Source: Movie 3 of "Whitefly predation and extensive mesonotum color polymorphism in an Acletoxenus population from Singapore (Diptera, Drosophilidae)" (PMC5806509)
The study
The authors found Acletoxenus cf. indicus on whitefly-infested chilli plants (Capsicum annuum) along a building corridor. They examine its identity, larval and adult morphology, larval behaviour, life cycle and parasitoids.

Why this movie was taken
It is part of the description of larval behaviour and is labelled "Acletoxenus Larva movement". The paper's ex-situ observations were of individuals placed on whitefly-infested leaves under a dissection microscope; behaviour was filmed with a Canon LEGRIA HF S30 video camera. Single view in ordinary light, with a dark surround; no fluorescent marker, and no genetic or drug treatment is described. The larva is the large pale, segmented body on the green leaf. Third instars are 3–4 mm long and about 1 mm wide, but the instar filmed is not stated. A "1x speed" label is printed in the last frame; whether other parts run at another speed is unsure. The first frame is very dark, possibly a fade. No clock or scale bar is seen in the two frames checked.

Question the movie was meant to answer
Does the larva change position or posture on the leaf, and if so, how does its body move and how fast?

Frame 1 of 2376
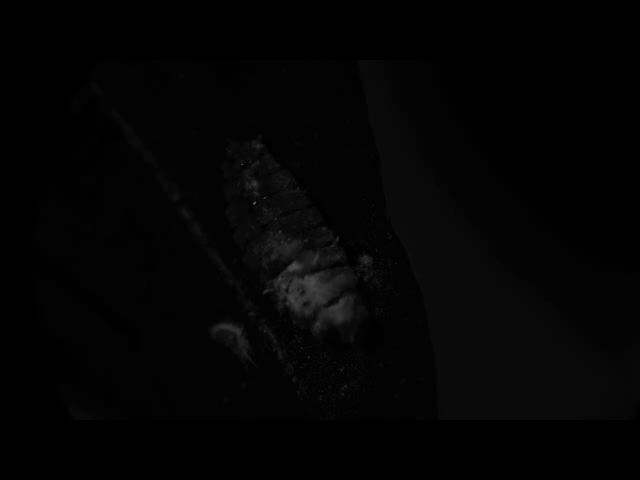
The system is a legless fly larva, an *Acletoxenus* predator of whiteflies, on a chilli leaf. Fly larvae have no jointed limbs. In related larvae, such as *Drosophila*, segmental muscles squeeze a fluid-filled body, and waves of contraction, running tail to head for forward crawling and head to tail for backing, shift the segments in turn while the mouthhooks and ventral pads or spinules grip the surface (PMC3616270). A predator of nearly immobile whitefly nymphs can probably afford to crawl slowly, holding tight to the leaf as it searches. The movie tests whether this larva uses such waves, bends or simply shifts posture, and how fast.

At the start, the larva lies on the leaf between a vein and the margin, its body nearly straight, with clear furrows between segments that will serve as landmarks for any contraction. One end is greenish and tapers; the other is broad and much paler. Mouthparts cannot be made out here, but in the authors' companion feeding footage a larva coated in the same pattern drives this pale end into whiteflies, so the pale end is very probably the head and the tapering end the tail. The pale covering is probably adhering whitefly wax. Powdery specks nearby are probably wax too, and the small curved object across the vein may be whitefly remains. The dim opening, a fade-in or a title background, cannot show whether the larva is resting or moving.

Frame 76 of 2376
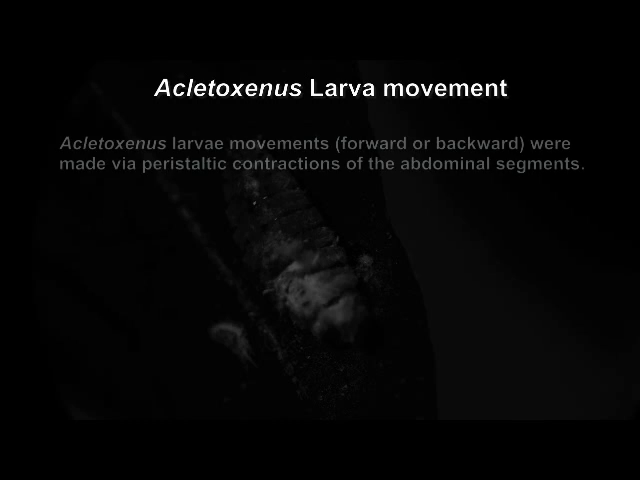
The larva shows no movement over this interval: its outline, the furrows between segments and its position against the vein and nearby wax specks all stay the same. That cannot be read as rest, because the dimmed picture is serving as a title background and is probably a frozen frame.

The authors' caption now states that these larvae go forward or backward by peristaltic contractions of the abdominal segments. That is their conclusion, not yet something the movie has shown. It fits the segmental waves known from *Drosophila*, where forward crawling uses waves running tail to head and backward crawling reverses them. If this larva does the same, each furrow should close and reopen in sequence. Because it can reverse, the direction of travel must be judged against the head, here probably the waxy end. In both directions the wave starts at whichever end trails, so wave order alone will not say which end is the head; mouthhook contact or head-searching movements are better evidence.

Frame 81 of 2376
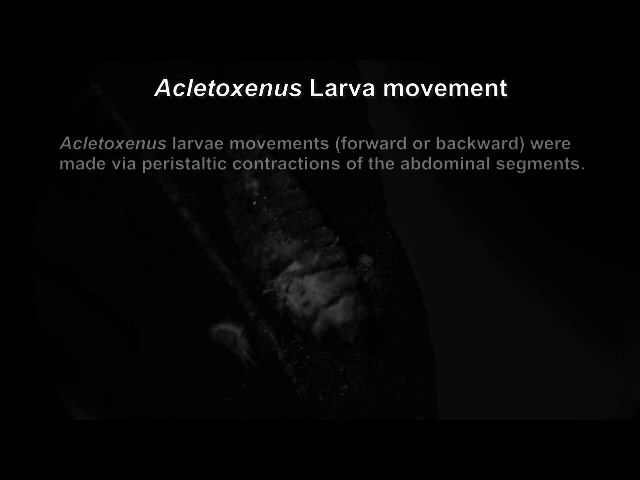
The larva still shows no movement: its segment furrows, both body ends and its position against the vein, the wax specks and the leaf margin match the previous view, and only the caption has become brighter. Five frames is a fraction of a second at ordinary video rates. In *Drosophila* larvae a crawling wave usually takes about a second or more, so even a live, active larva might show little in so short a span. With the picture probably still frozen behind the title, this stillness says nothing about whether the animal is resting, feeding or gripping the leaf between strides. The peristalsis named in the caption therefore remains untested.

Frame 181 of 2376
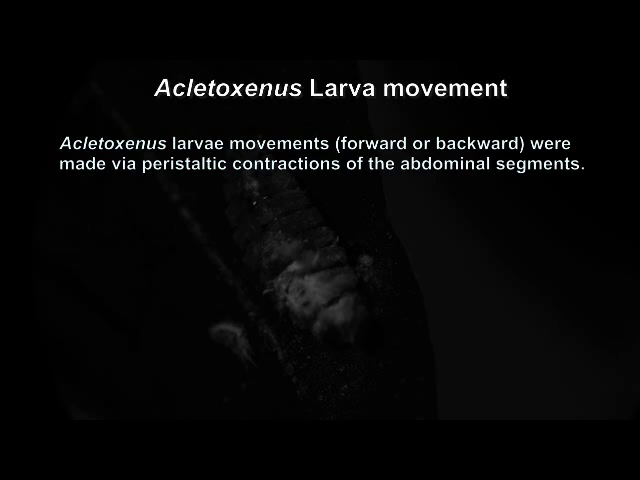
The larva again holds exactly the same posture: its furrows, the pale broad end and the neighbouring wax patch keep their places while only the caption finishes brightening. This stretch is longer, 100 frames, or roughly three to four seconds if the video runs at an ordinary 25–30 frames per second. A forward wave in a first-instar *Drosophila* larva lasts about 1.4 seconds (PMC3616270), so there would be time for about two strides; if this were live footage the animal would not be crawling at a comparable pace.

A live larva could still lie this quietly while gripping the leaf or feeding. However, feeding usually brings small head and mouthhook movements, and even a resting larva has a beating dorsal vessel and gut contractions. None is visible here, but the dimming could hide such small motions. The complete stillness therefore fits the frozen title picture best, and it gives neither a resting time nor a crawling speed.

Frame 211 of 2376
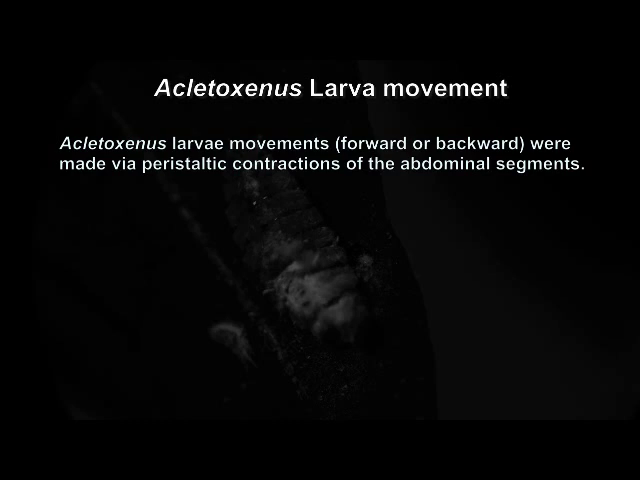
The larva shows no change over these 30 frames, about a second at ordinary video rates: its segment furrows, the pale broad end and the debris on its back keep their places relative to the vein and the curved object beside it. In *Drosophila* a single crawling wave takes roughly this long, so a live larva in mid-stride should have shortened and re-extended at least some segments here; none did. Because the picture is probably still the frozen title background, this adds nothing about whether the animal is resting, gripping or feeding, and the peristalsis in the caption remains untested. The posture is still useful as a baseline: a nearly straight body with evenly spaced furrows, against which the first real contraction can be judged.

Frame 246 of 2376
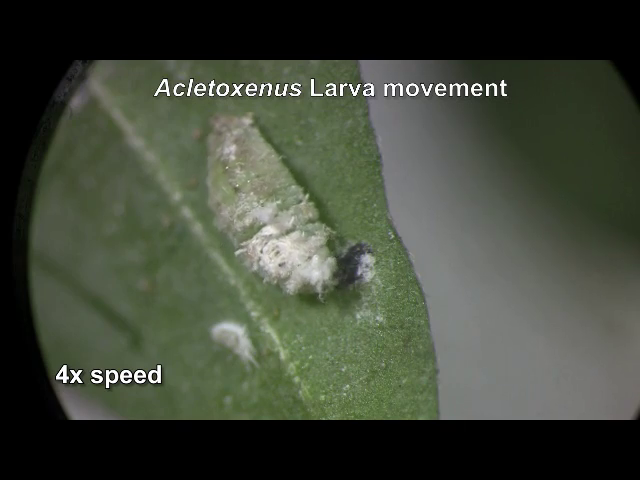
The larva is now crawling backward: its greenish tail leads and its waxy head is drawn along behind. The waxy tip shifts first, the furrows behind it follow in order, and the tail end moves about a second later at the labelled 4x speed, so a contraction wave can be followed from head to tail. A second wave begins midway, when the head pulls in sharply and its furrows bunch. Each stride takes about two and a half to three seconds, and together they carry the larva nearly a fifth of its body length. The tail advances less than the head, so the body ends about a tenth shorter, while the vein and the dark, wax-dusted body beside the larva (probably a whitefly puparium) stay put.

This order matches backward crawling in *Drosophila*, where waves run from anterior to posterior (PMC3616270), though those larvae complete a forward wave in about 1.4 seconds. A thin, waxy flap hangs at the head tip and moves with it, perhaps a whitefly case it is holding.

The pale region is a fibrous coating carried along on the cuticle. The companion footage's caption says emptied whitefly cases are often glued to the larva with secreted mucus, which would account for it and may offer camouflage.

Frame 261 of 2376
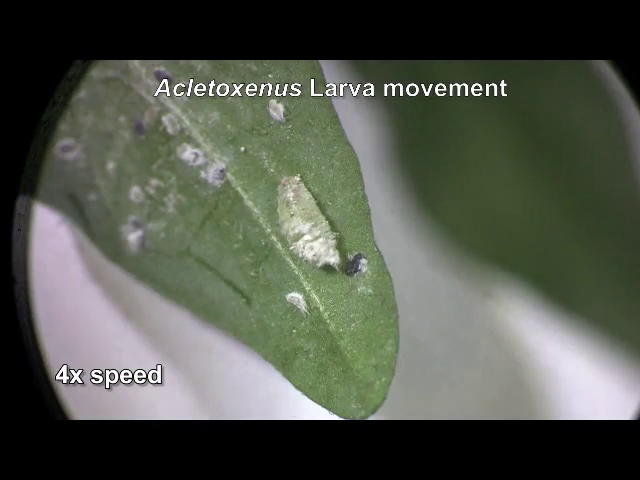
The larva keeps backing, tail first, and gains about a tenth of its body length. The view zooms out, so its smaller size is not contraction; judged against the dark body and the pale curved object, its length is nearly unchanged. The tail moves away from the dark body mostly in the first half, then the waxy head draws clear and leaves a small gap. This fits the tail extending after the earlier contraction at the head end, as body fluid is pushed rearward, though the zoom blur hides the furrows and any wave. If the 4x label applies, this took about two seconds.

The wider view puts the larva near the leaf tip, alongside the midrib with its tail pointing up the leaf, where many small, wax-edged bodies sit, probably whitefly nymphs, puparia or their empty cases. Some are dark, which could be their normal colour or parasitism. The larva is backing into an area of possible prey, so it is unlikely to be steering toward them with its head.

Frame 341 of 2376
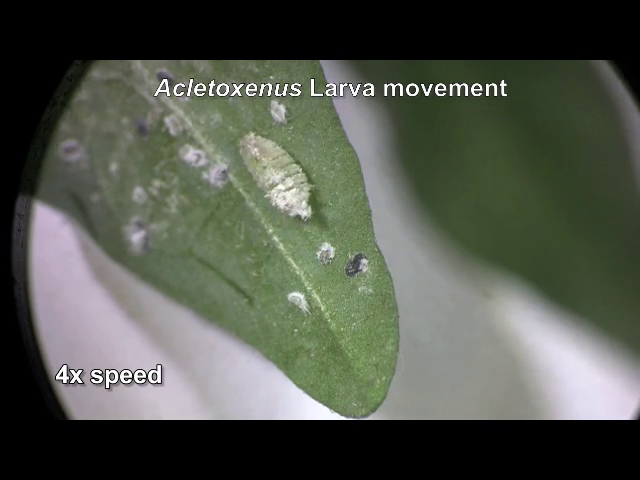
The larva backs steadily up the leaf, tail first, and its head now shows steps that fit peristaltic strides. The waxy head jumps, almost stops, then jumps again, roughly every three to three and a half seconds at 4x, while the tail recedes more evenly. The larva gains just over half a body length in 11–13 seconds, about 4–5% of its length per second. The rest of the body moves together too closely at this magnification for the wave to be followed.

The first pause of the head is caused by something else: its tip is holding, or stuck to, a small wax-fringed whitefly body. As the body backs away, that case seems to be tugged or tipped over slightly, the head stretches into a thin neck by roughly a tenth of a body length, and then it lets go and snaps back. The case stays on the leaf afterwards. In the companion footage the mouthhooks stab whiteflies and lift them in this way, so the larva is probably releasing a case it had handled or fed on, although no feeding is visible here.

Late on, the tail bends toward the midrib and a nymph cluster. A tail bending toward them says nothing about prey-seeking.

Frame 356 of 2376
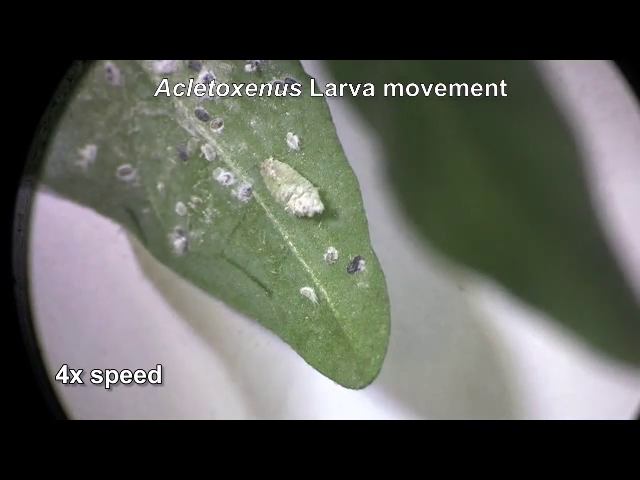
The larva stops gaining ground and starts to swing its head. The tail stays almost level with the paired nymphs by the midrib, so it is probably gripping, while the waxy head draws in and moves slightly toward the leaf margin, tilting the body more across the midrib. The camera zooms out at the start, so most of the apparent shrinkage is not contraction; judged against the fixed nymphs, the body shortens by only roughly 5–10%. The head shortening first could be the opening of another backward stride, but unequal contraction of the two flanks at the front would turn the head in the same way, and the furrows are too coarse to separate these. At 4x speed the interval lasts about two seconds.

The wider view reveals many more pale and dark whitefly bodies farther up the leaf. The tail points at this denser patch while the head faces away from it, so the larva is not heading there to feed.

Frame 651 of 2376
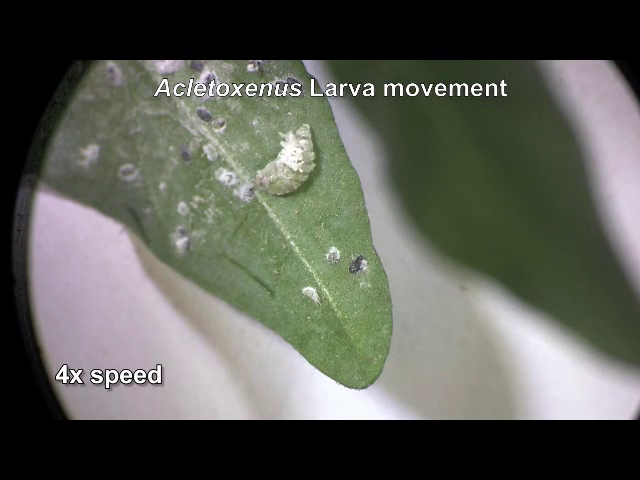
The larva swings its head from side to side and turns, anchored by its tail. The waxy head first bends toward the margin, pushes out a narrow brownish tip there, and swings back. The whole body then backs about a fifth of its length, bringing the tail to the waxy whitefly body beside the midrib. With the tail held there, the head sweeps up the leaf, leaving the body in a C and turned by roughly a right angle. At 4x this takes about 40–47 seconds.

The brownish tip that telescopes out is the likely mouth end; the companion footage shows the same tip touching prey and its caption describes larvae raising and swinging this anterior end. In *Drosophila*, head sweeps come from contraction of anterior segments on one side (PMC3156121), and the same probably bends this larva, so this is searching and steering rather than a straight stride.

Near the end, the head sweeps across the isolated waxy whitefly body near the margin. That body leaves its place, and a pale flap now rides on the head's inner flank, so the head or its sticky coat has probably dislodged it. The tail's contact with the midrib whitefly is probably incidental.

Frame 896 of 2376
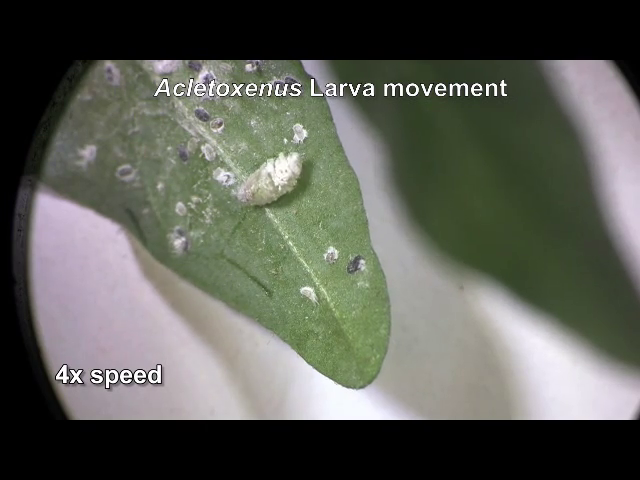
The larva crawls forward to the leaf margin, probes the edge, then backs away to the midrib. It first straightens from its C, and the whitefly body carried on its flank settles on the leaf about an eighth of a body length from where it had been, turned and with a small waxy fleck beside it. So sweeping did move it. The narrow brown tip then stretches out and touches the leaf edge, while the tail leaves the midrib by roughly a fifth of a body length. This forward part takes about 22–26 seconds at 4x.

Late on, the head pulls abruptly away from the margin and the tail follows only after a short delay, sliding back onto the whitefly beside the midrib. The head withdraws by about half a body length and the tail by rather less, so the body ends roughly a sixth shorter. Contraction starting at the head and reaching the tail later fits a head-to-tail wave of backward crawling. This takes 11–13 seconds, close to the pace of the earlier backing.

The edge probably turned the larva back. Its tail, not its mouth, now covers the midrib whitefly, so this is not a return to prey.

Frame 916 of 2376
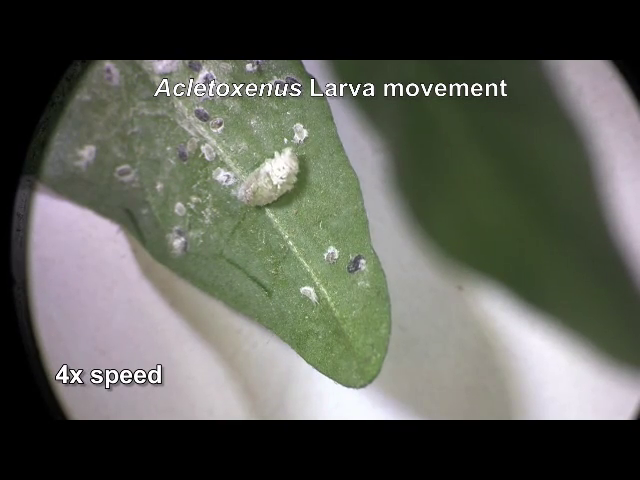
The larva holds its tail at the midrib while its head end bends up the leaf and draws in slightly, so this is a change of posture more than a stride. The waxy head keeps its place at first, then swings away from the margin side and toward the leaf base in the middle of the interval, and afterwards almost stops. The body becomes blunter and more curved, and perhaps 5% shorter. Longitudinal muscles contracting harder on the up-leaf side would do this against a gripping tail, although a lifted head could also make the body look shorter. At 4x, the interval lasts about three seconds.

An anchored tail with a mobile head is the arrangement of a searching sweep, in which the front can test new directions without losing the grip behind. The head touches no whitefly here and no feeding movement can be seen. One waxy body of the midrib pair stays exposed just up the leaf from the tail.

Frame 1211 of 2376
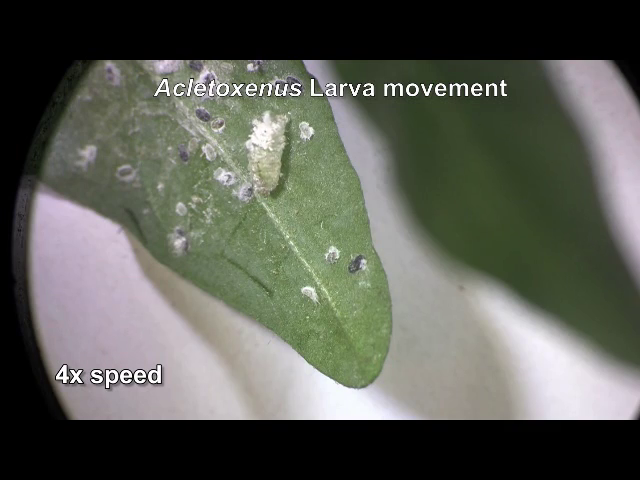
The larva pivots on its tail until its head points up the leaf, then reaches out and touches the isolated whitefly body. Early on, the tail slides slightly toward the leaf tip while the head sweeps up the leaf, and the body bunches into a blunt C; longitudinal muscles on the inner side are probably contracting hardest. As the body re-extends, the brown tip touches the loose waxy fleck, then stretches sideways into a thin snout and meets the whitefly. Contact lasts about four to five seconds at 4x and shifts the whitefly by some 6% of a body length before the head pulls back. The larva then moves up the leaf head first, its tail following, by roughly an eighth of a body length. The whole interval takes about 39–47 seconds.

This directed reach supports the waxy end as the head. The companion caption says a touched whitefly is stabbed and emptied, but here the larva leaves quickly. Perhaps the body was an empty case, since it had already come loose; rejection is a guess, and mouthhooks are not resolved.

The departing tail exposes a dark whitefly body by the midrib that stays fixed; the tail had merely covered it.

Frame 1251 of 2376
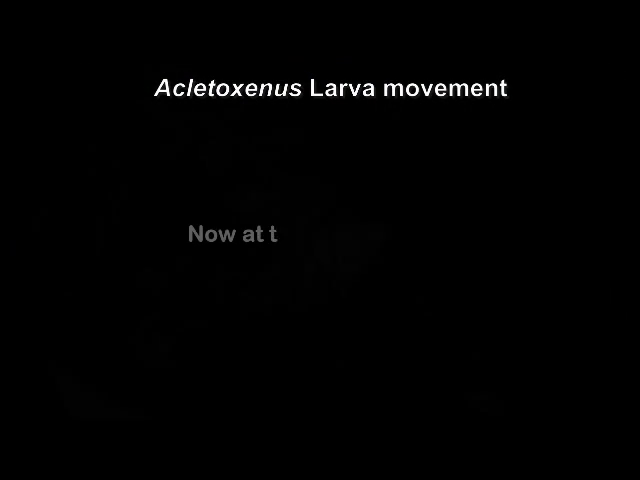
The larva appears to continue its slow, head-first movement up the leaf until the footage fades out. Measured against the nearby whitefly bodies, which stay fixed, the waxy head reaches slightly farther up-leaf and looks a little narrower, while the tail advances less. The gain is only a few percent of body length over about two seconds of real time at 4x. This would fit the leading segments re-extending as muscle contraction behind them pushes body fluid along in a forward stride, but the shift is small and no furrow can be followed as a wave.

The brown tip bends briefly toward the whitefly it had touched, then straightens without reaching it again, so the larva is leaving that body behind.

The darkness that follows is an editing break with a new caption starting, so it says nothing about the larva stopping, and any new posture afterwards should not be read as continuous with this one.

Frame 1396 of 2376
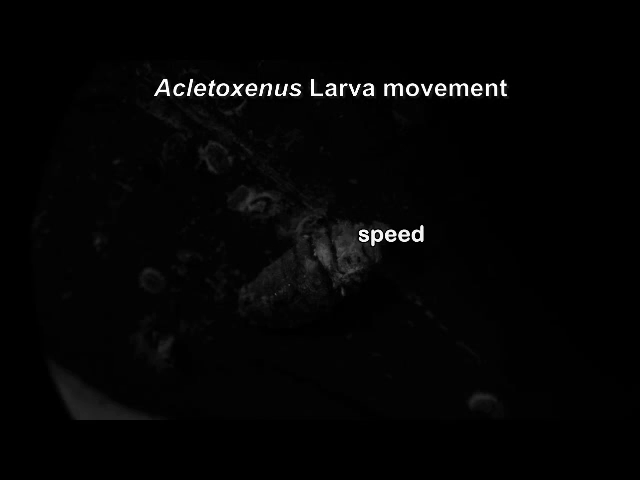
The larva shows no movement that can be measured here: once the new view appears, its body outline, the deep furrows beside its wax-dusted head end and its distance from the curved whitefly remains by the midrib all stay the same. The stretch lasts about five to six seconds at ordinary frame rates, longer than a whole stride in the previous clip, so a larva crawling as before should have shifted. The dimmed picture is probably frozen behind the caption, so this is not evidence of rest or gripping.

The larva lies across the midrib with its waxy head end over it, giving a baseline for the next clip. Two small dark spots on that waxy part could be debris or pigment; at the head end they cannot be the posterior spiracles. The caption announces real speed, so stride timing should soon no longer depend on the 4x correction.

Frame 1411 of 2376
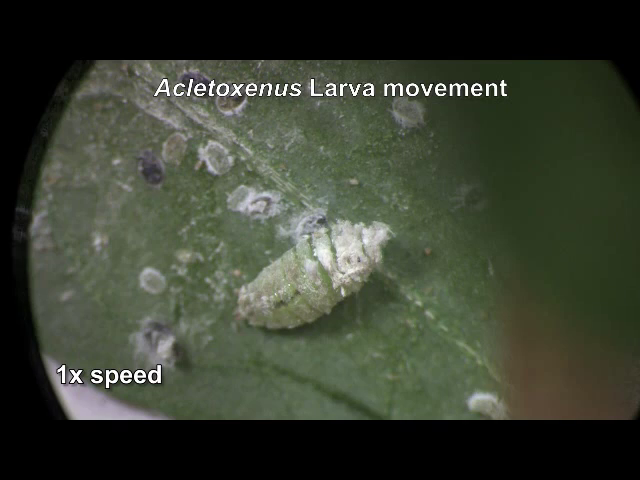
The larva does not measurably move: as the picture lights up, both body ends, the deep furrows and the whitefly bodies beside it keep their places. The interval is only about half a second, and part of it is probably still the frozen title, so even a crawling larva might show little. The 1x label does mean that later stride times can be read directly.

The clearer view shows how the waxy coat fits a flexible crawler. The coat is thick over the head end and split along the furrows, exposing greener cuticle between the plates; the soft folds probably flex there as segments shorten, without the coat having to stretch. The companion footage's caption says emptied whitefly cases are glued on with mucus, which would start at the end that feeds and so fits a coat thickest at the front. The larva's flank also touches a wax-fringed whitefly body at the midrib.

An out-of-focus whitefly near the margin sits where none was present in the 4x clip, so this clip was probably filmed earlier, although it is shown second.

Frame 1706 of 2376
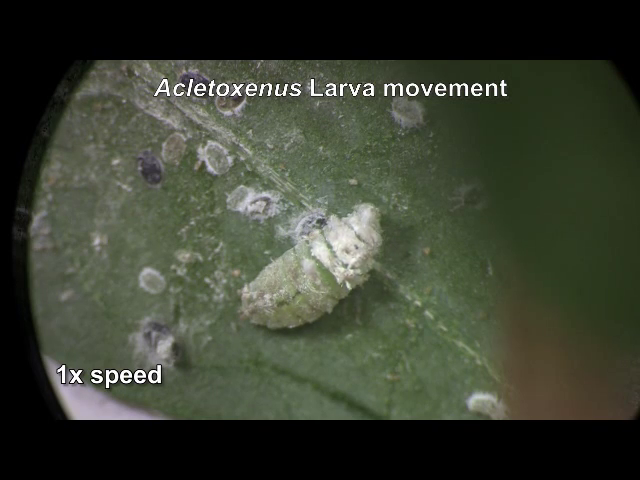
The larva keeps most of its body in place and sweeps its waxy head from side to side instead of crawling. The head tip first stretches out slightly and bends away from the whitefly body at the midrib, by roughly a tenth of a body length. It briefly hovers there, then swings back past its starting line toward the side where that whitefly lies, about twice as far. The tail hardly moves, so it is probably gripping the leaf while longitudinal muscles shorten first one flank and then the other. The gaps between wax plates change shape as this happens, supporting the idea that bending occurs in the furrows. At 1x speed and ordinary frame rates, this takes about 10–12 seconds, with most of the return in the last three to four.

This resembles head sweeping in *Drosophila* larvae, where contraction of anterior segments on one side turns the front (PMC3156121), and the companion footage's caption describes *Acletoxenus* larvae raising and swinging the anterior end as they move. The head does not clearly contact prey, so this is searching, though the cue it searches for is unknown.

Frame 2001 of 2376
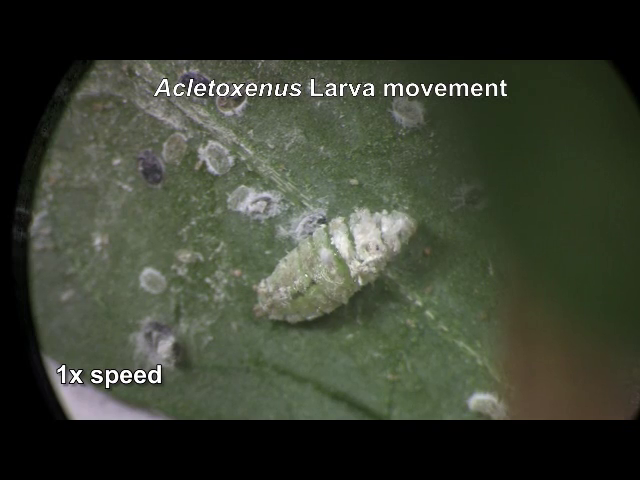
The larva now makes a forward stride and combines it with another sweep. The tail draws in first, by about a tenth of a body length; the middle segments and then the furrow at the edge of the waxy coat follow over the next one to two seconds, and the whole stride takes about four to five seconds. A contraction wave thus passes from tail to head at real speed. The head tip then swings away from the whitefly at the midrib and reaches out, before partly swinging back as the tail holds still. The body ends roughly a tenth longer than at its shortest, with more green cuticle showing between the wax plates, which fits furrows opening as those segments extend.

Muscles at the tail probably shorten first and push body fluid forward, and unequal contraction of the two flanks then steers the head. At 1x the interval takes about 10–12 seconds, so progress is slow; a forward wave in a first-instar *Drosophila* larva lasts about 1.4 seconds (PMC3616270).

This is the order expected of forward peristalsis with the waxy end as head. The larva slides past the fixed whitefly without visibly feeding, so simple exploration is likely.

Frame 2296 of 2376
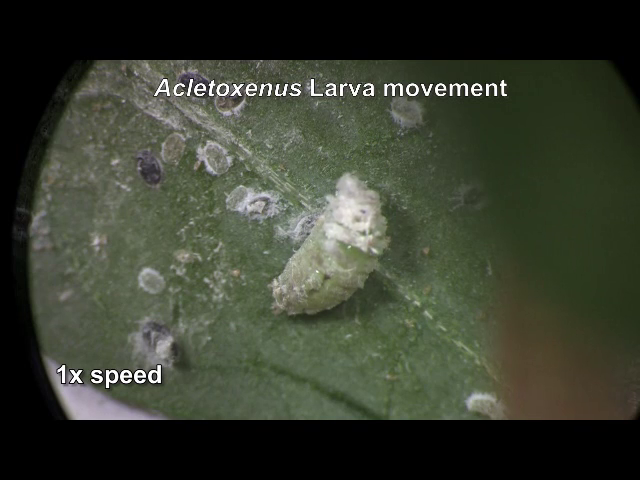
The larva makes another small forward step, then swings its head across toward the side where the midrib whitefly lies. After little change, the tail draws in by nearly a tenth of a body length, the middle segments follow about a second and a half later, and the step is over in three to four seconds, again tail to head. The head bends mostly during and after this step, moving sideways by about 40% of a body length in all and reaching a near-halt in the last two seconds. Step then sweep repeats the previous order, suggesting the tail shortens and grips before the head searches.

The wax plates crowd together on the inner flank while green cuticle still shows on the outer one, which supports one-sided longitudinal muscle contraction. The tip also blurs, so the head is probably lifted off the leaf, as the companion footage's caption describes.

The larva's flank partly covers the whitefly, but the head swings past it without visible feeding, so this fits exploration better than an attack.

